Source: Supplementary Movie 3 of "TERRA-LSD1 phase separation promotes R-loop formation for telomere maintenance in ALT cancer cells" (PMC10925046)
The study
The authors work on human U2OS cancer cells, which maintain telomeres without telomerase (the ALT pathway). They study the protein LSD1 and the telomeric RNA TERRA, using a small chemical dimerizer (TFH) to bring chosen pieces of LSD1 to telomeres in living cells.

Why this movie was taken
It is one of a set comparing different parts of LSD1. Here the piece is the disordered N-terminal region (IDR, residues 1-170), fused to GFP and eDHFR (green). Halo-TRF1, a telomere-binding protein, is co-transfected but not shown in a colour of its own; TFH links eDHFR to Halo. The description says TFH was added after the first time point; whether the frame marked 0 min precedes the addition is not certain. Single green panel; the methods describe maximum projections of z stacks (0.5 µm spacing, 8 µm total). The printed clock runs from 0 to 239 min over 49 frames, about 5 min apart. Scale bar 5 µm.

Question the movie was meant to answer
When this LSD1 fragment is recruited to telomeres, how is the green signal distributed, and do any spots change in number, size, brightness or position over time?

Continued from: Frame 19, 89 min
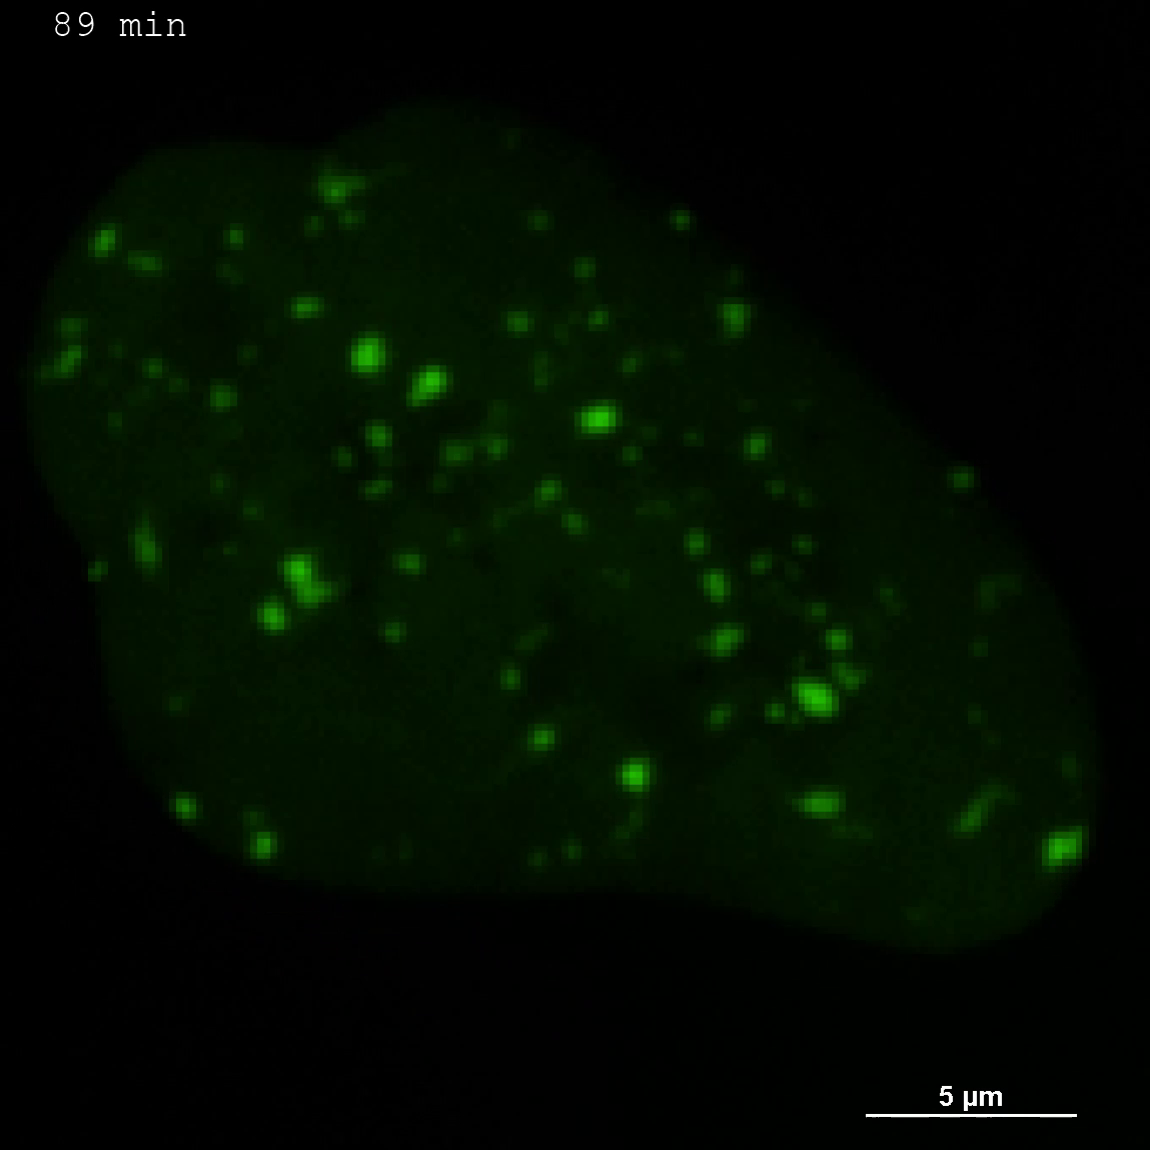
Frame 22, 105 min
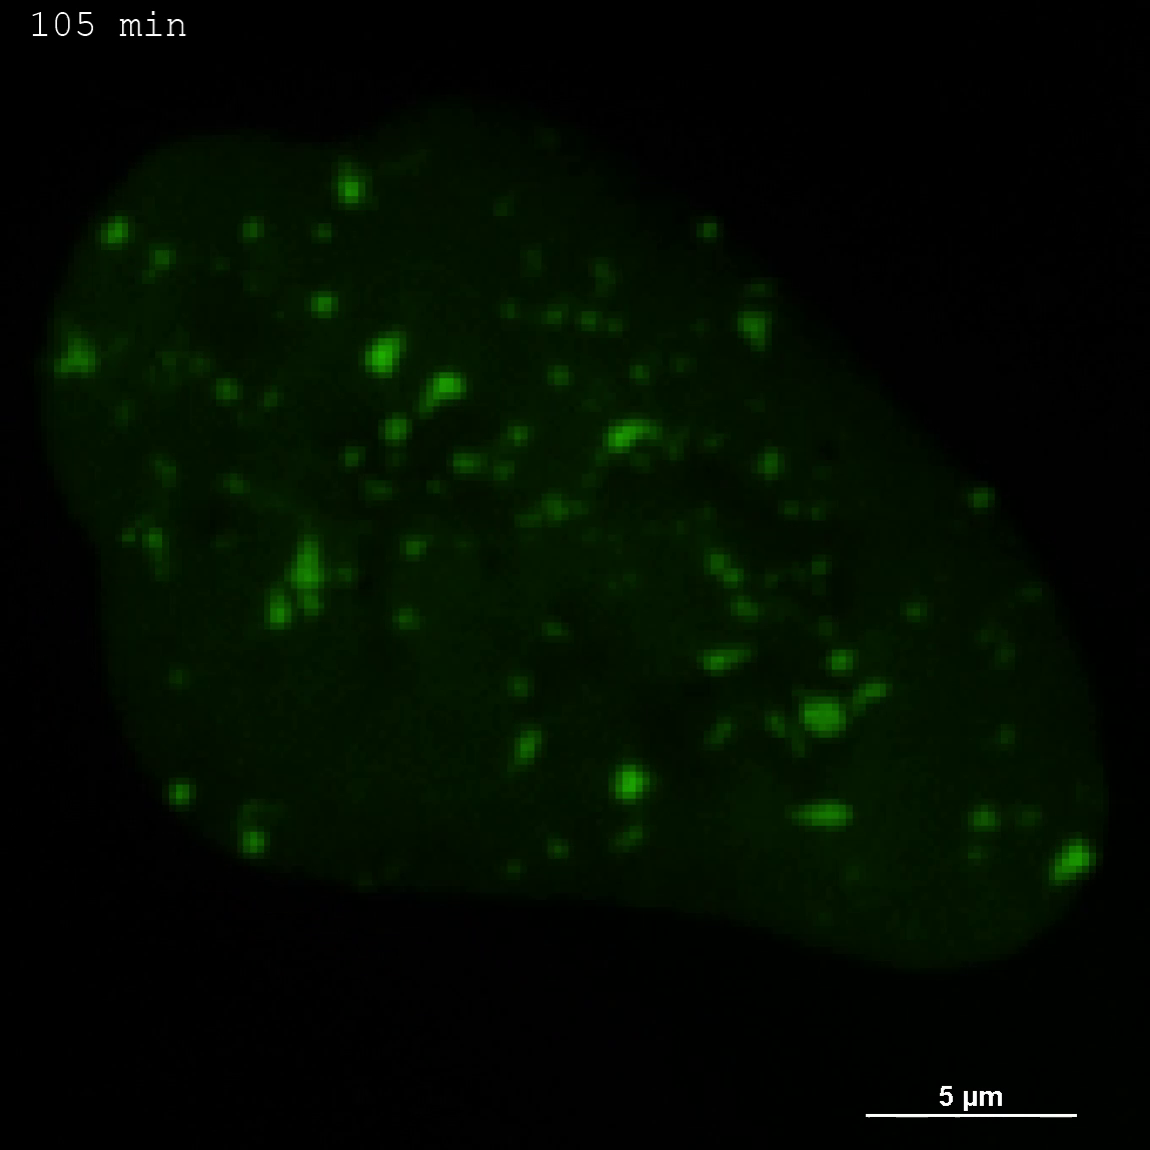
The nucleus turns by roughly 2°, carrying most telomeres with it: foci along the upper long edge move about 0.5 µm toward the tapered end, while those low in the nucleus shift slightly the other way.

Within this motion, linked telomeres open out as often as they gather. A compact bright focus in the upper-middle nucleus lengthens by 94 min and remains a bent body over 1 µm long, too persistent for smear. It is probably several telomeres separating or turning side-on, not a drop relaxing toward a sphere. The oblique streak near the tip resolves into a compact focus with dim neighbours, favouring the contact I proposed at 89 min. Another pair closes to about 0.65 µm by 100 min, then gives way to a chain of dimmer spots. At the cleft-side margin, however, two foci merge into one irregular patch.

The LSD1 tail still coats telomeres without visibly pooling them. Its focal signal falls by about a tenth, with a slighter fall in the nucleoplasm. Bleaching, focus or spreading into longer bodies could explain this; added recruitment could not.

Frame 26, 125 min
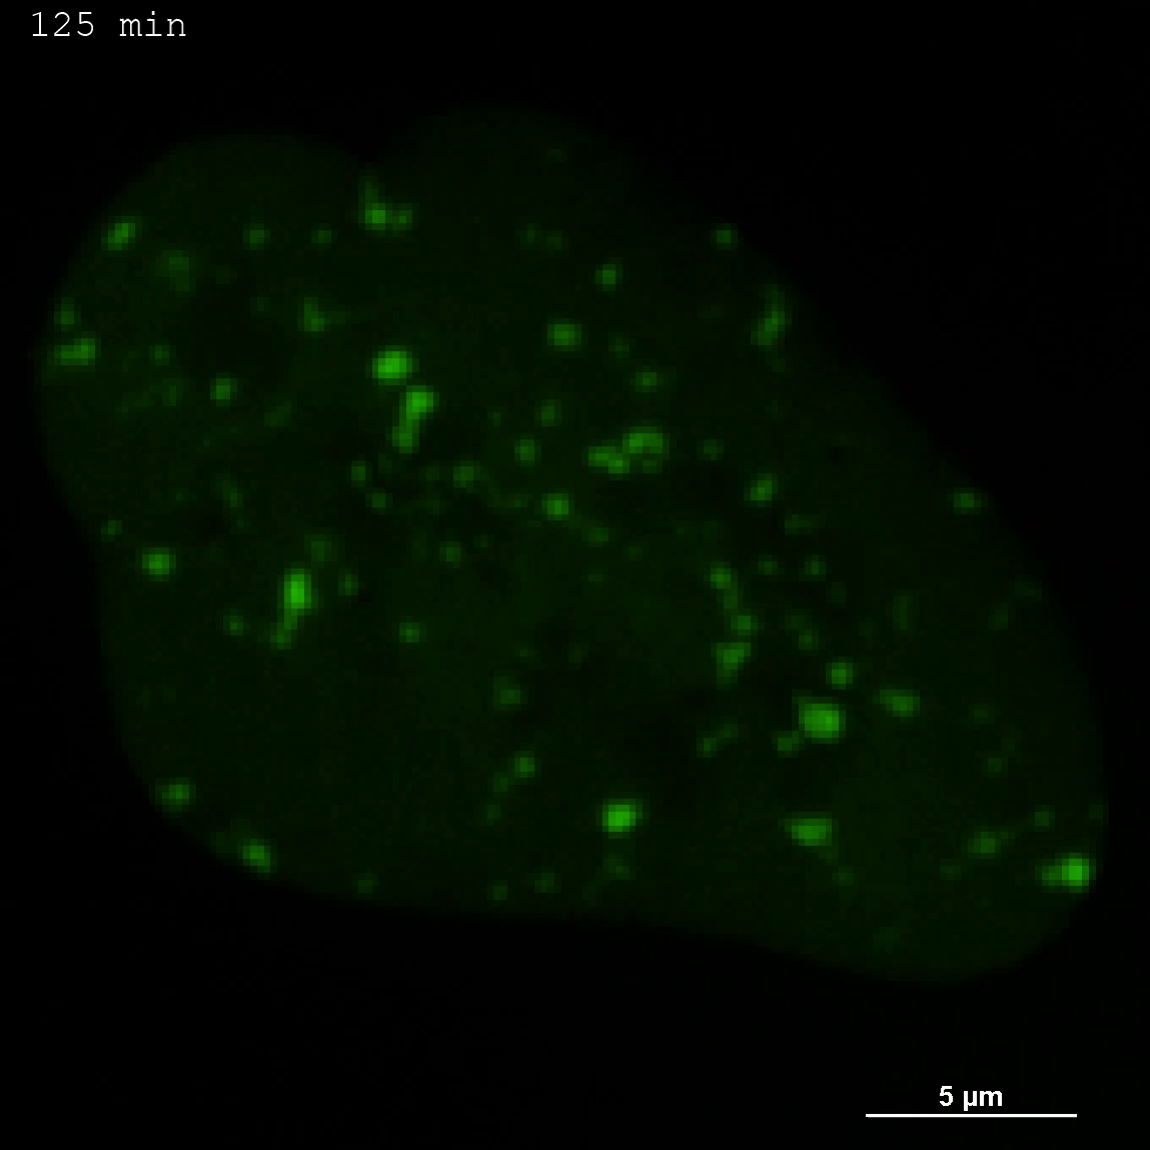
The telomeres are gathering into a few local groups more than in earlier intervals, but each group remains a chain or cluster of distinct bodies. In the cleft-side half, the group that had been L-shaped joins its bright neighbour: the two form one U-shaped body at 110 min and a dense, irregular cluster at 115 min. By 125 min this has drawn into an elongated core with a short tail and a detached dim focus, so the join partly reverses.

In the upper-middle nucleus, a bright elongated focus and its dimmer neighbour close stepwise from about 1.5 to 0.9 µm, becoming linked by 115 min, while a third focus approaches to about 1.1 µm. Nearby, two dim foci give way to one compact focus that lasts from 120 min. In the tapered half, three foci line up into an arc. Weak tail–tail attraction could hold such neighbours, though chromatin folding alone could align them.

Other contacts fail: the bent body opens into a chain nearly 2 µm long, suggesting several telomeres, and the patch at the cleft-side margin splits again. Overall brightness barely changes, so gathering still involves no evident added tail recruitment.

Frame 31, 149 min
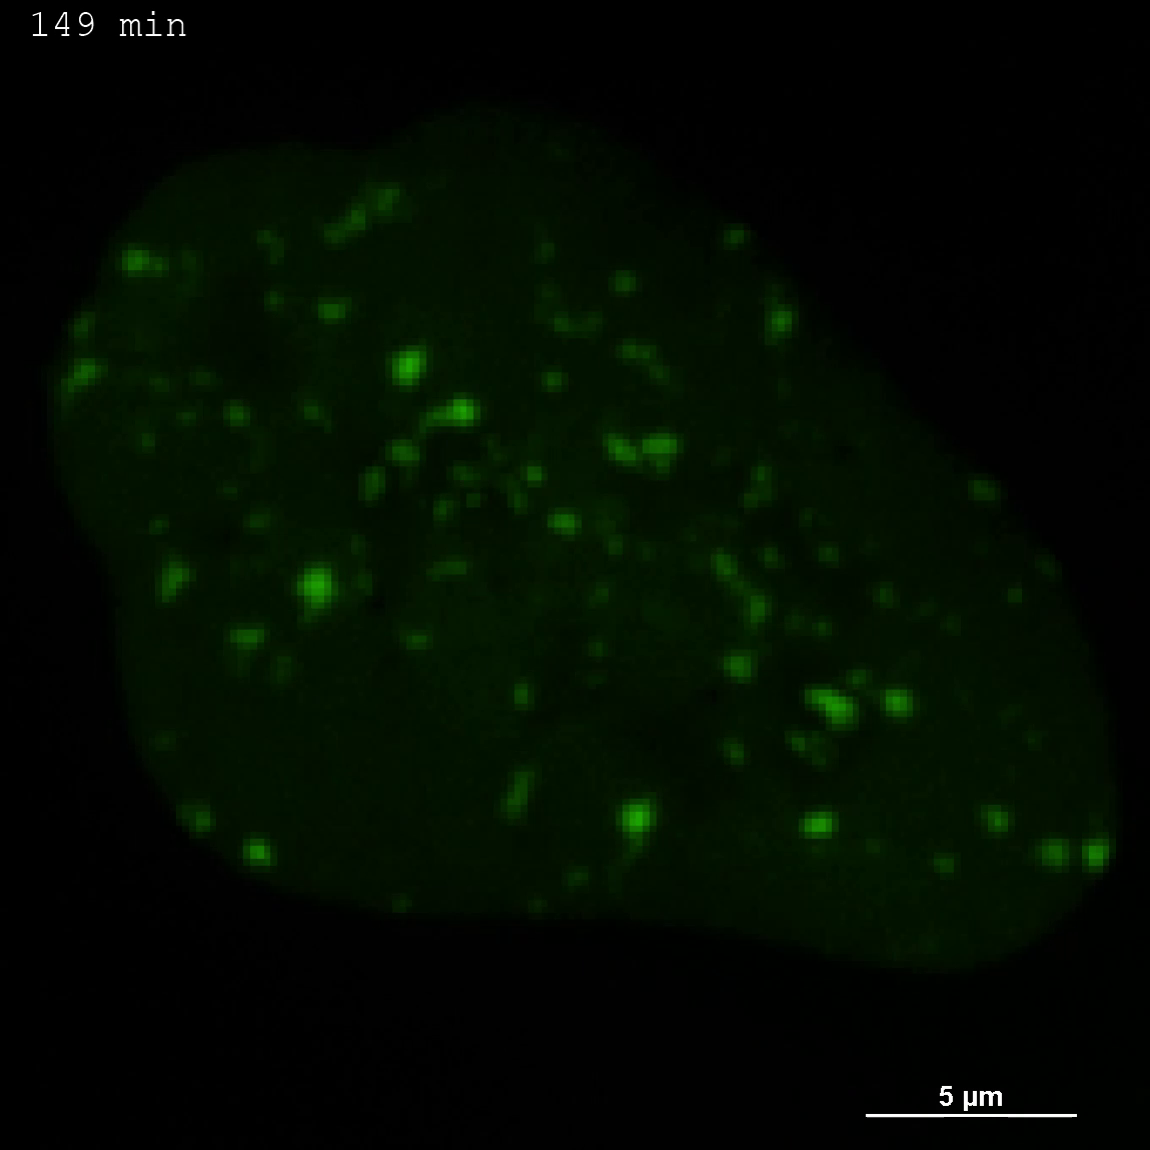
The telomeres lose most of the local gathering I noted at 125 min, so it was not the start of stable clustering. In the upper-middle nucleus, the linked body swings away from its bright neighbour (peaks about 1.0 to 1.7 µm apart) and leaves a dimmer focus behind. The arc in the tapered half breaks up, the compact bright focus near it opens into a double-lobed body, and the elongated focus at the tip splits by 135 min into two that stay apart.

The group that was once L-shaped ends as one bright, round focus, but its tail first breaks into separate dim foci. This compaction therefore reflects lost partners at least partly, rather than drop-like relaxation alone. Some joining continues: a dim chain in the lower half draws into one elongated body by 144 min.

The bright focus near the lower edge keeps a fine tail about 1.5–2 µm long, perhaps telomeric chromatin stretched between two anchored points, or a row of unresolved dim foci. The nucleus turns back by about 1° and its cleft smooths, while the adjacent telomeres spread into a chain almost 2 µm long. LSD1-tail contacts thus still yield to chromatin motion, and the foci dim slightly rather than brighten.

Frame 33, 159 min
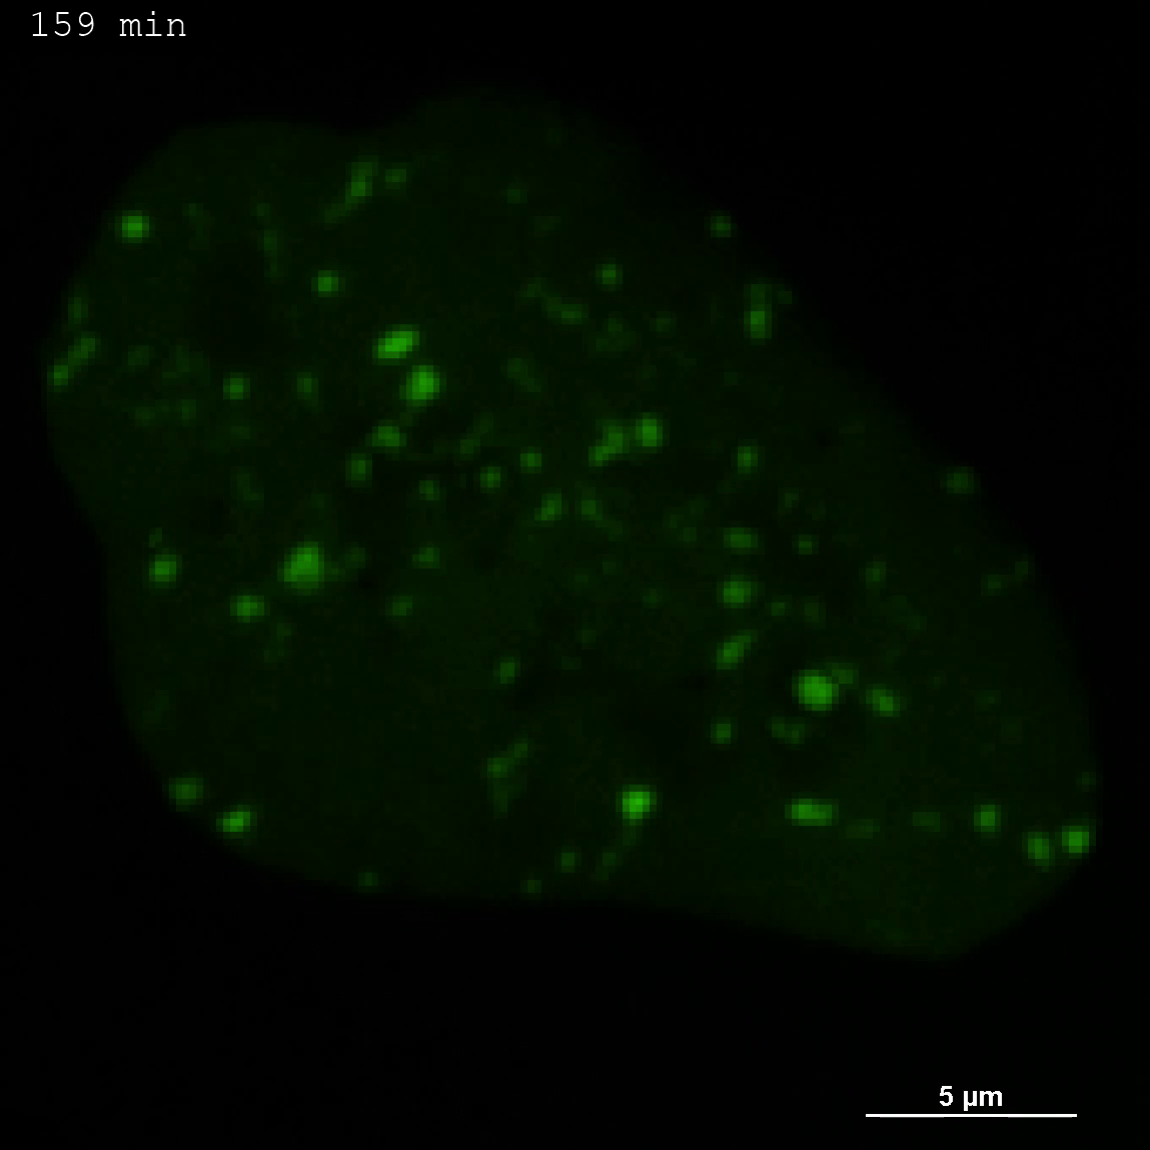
The telomeres again reverse several arrangements rather than settling into larger bodies. In the tapered half, the body that opened into two lobes by 149 min draws back by 154 min and ends as one bright, round focus. Such repeated opening and closing suggests telomeres that stay linked, perhaps through tail–tail attraction, although turning in depth could also hide one lobe.

In the upper-middle nucleus, two bright foci approach steadily, from about 1.7 to 1.4 to 1.15 µm, as one loses its dim tail and becomes compact, but they remain separate. At the tip, the split pair touches at 154 min, then parts again, so meeting does not ensure lasting fusion. The elongated body that formed in the lower half by 144 min also loosens into a dim, branched group.

The nucleus shifts unevenly toward its lobed margin, carrying telomeres by about 0.4–0.9 µm. Overall brightness and the nucleoplasmic pool remain similar, so the re-formed round focus probably reflects local regrouping rather than added LSD1-tail recruitment.

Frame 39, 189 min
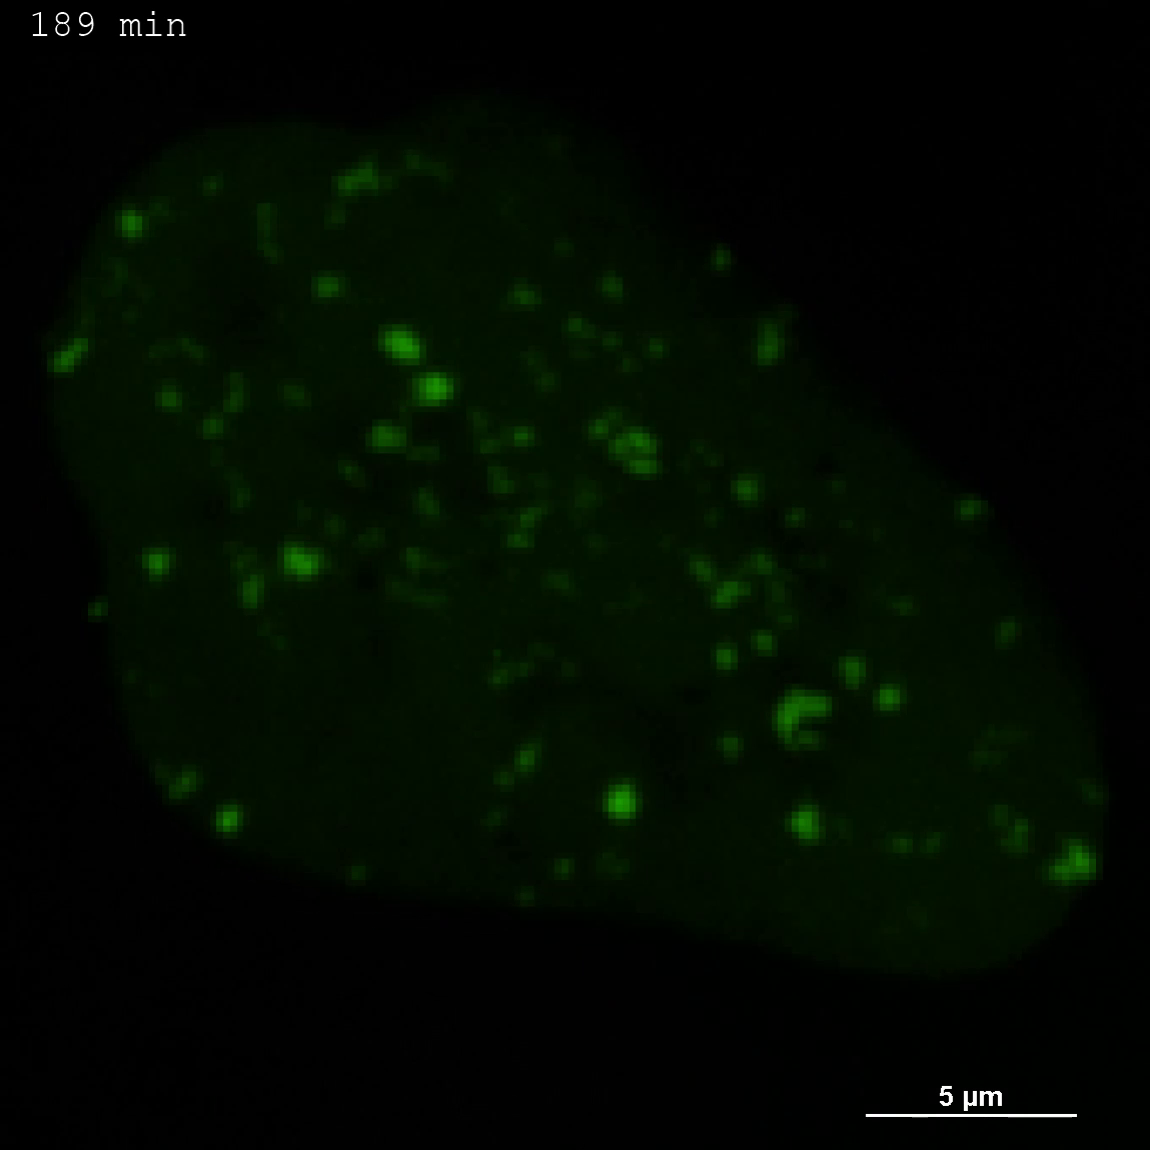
The telomeres now form their most persistent multi-part groups so far, though only at a few sites. In the tapered half, the bright round focus opens by 169 min and takes in dim spots beside it. The group stays together for 20 min as a changing arc or wedge, ending as a crescent about 1.3 µm wide. In mid-nucleus, a bright focus and its lobed neighbour join by 169 min and end as a ring-like cluster. The split pair at the tip reconnects by 174 min and stays joined, so its earlier parting at 159 min was not final.

Tail–tail attraction may hold these neighbours, but none rounds into a drop. Chromatin may constrain them, or they may wrap around an unlabelled body, perhaps PML.

The upper-middle bright pair instead closes to about 0.8 µm, then retreats to 1.3 µm. The fine tail on the lower-edge focus persists to 184 min and is gone at 189 min, so that link was not permanent. The nucleus turns slightly, carrying tapered-half telomeres up to 0.8 µm. Foci and nucleoplasm both dim by about a tenth, which fits bleaching or focus and makes this regrouping rather than added recruitment.

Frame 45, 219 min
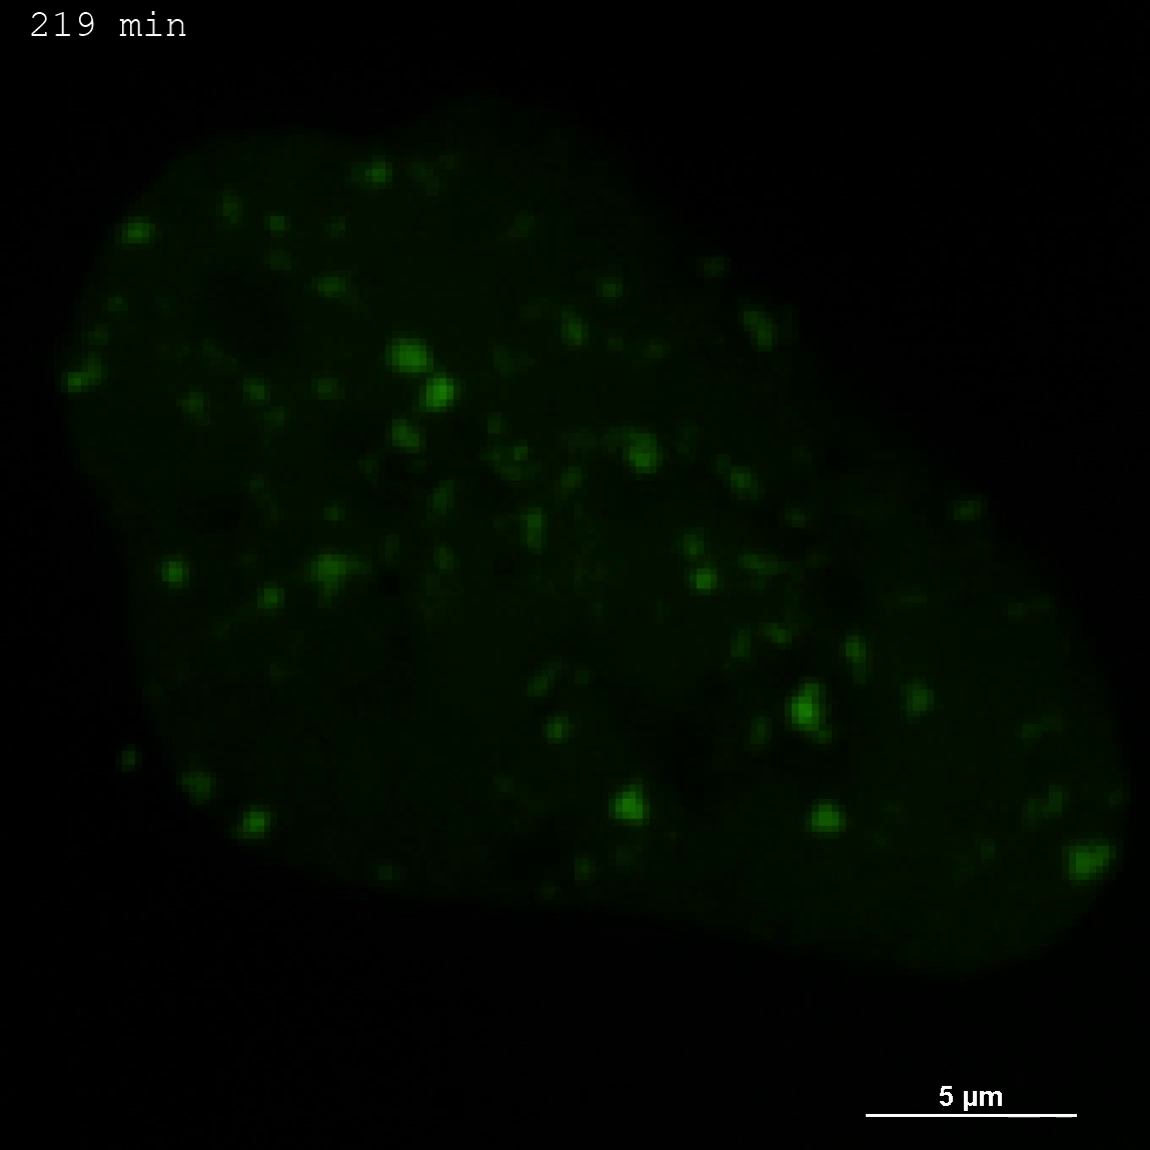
The telomeres tighten two of the multi-part groups I described at 189 min. In the tapered half, the crescent closes its gap within 10 min and, by 209 min, becomes an upright body that keeps an uneven outline and a small attached lobe. In mid-nucleus, the ring-like cluster contracts more gradually, ending as one compact body as its side focus fades or moves away. The tip pair also stays joined. These contacts, now lasting 45 min or more, are the strongest case for local coalescence or tail–tail cohesion, although rotation in depth could hide a ring or gap.

Cohesion is still selective: the upper-middle bright pair stays two peaks about 1.0–1.3 µm apart, and a bright focus in the cleft-side half loosens into a branched body.

The marginal body slides about 3.6 µm along the nucleus and ends outside it, confirming independent movement. Foci and nucleoplasm dim together at 219 min, suggesting focus or bleaching rather than release of the LSD1 tail.

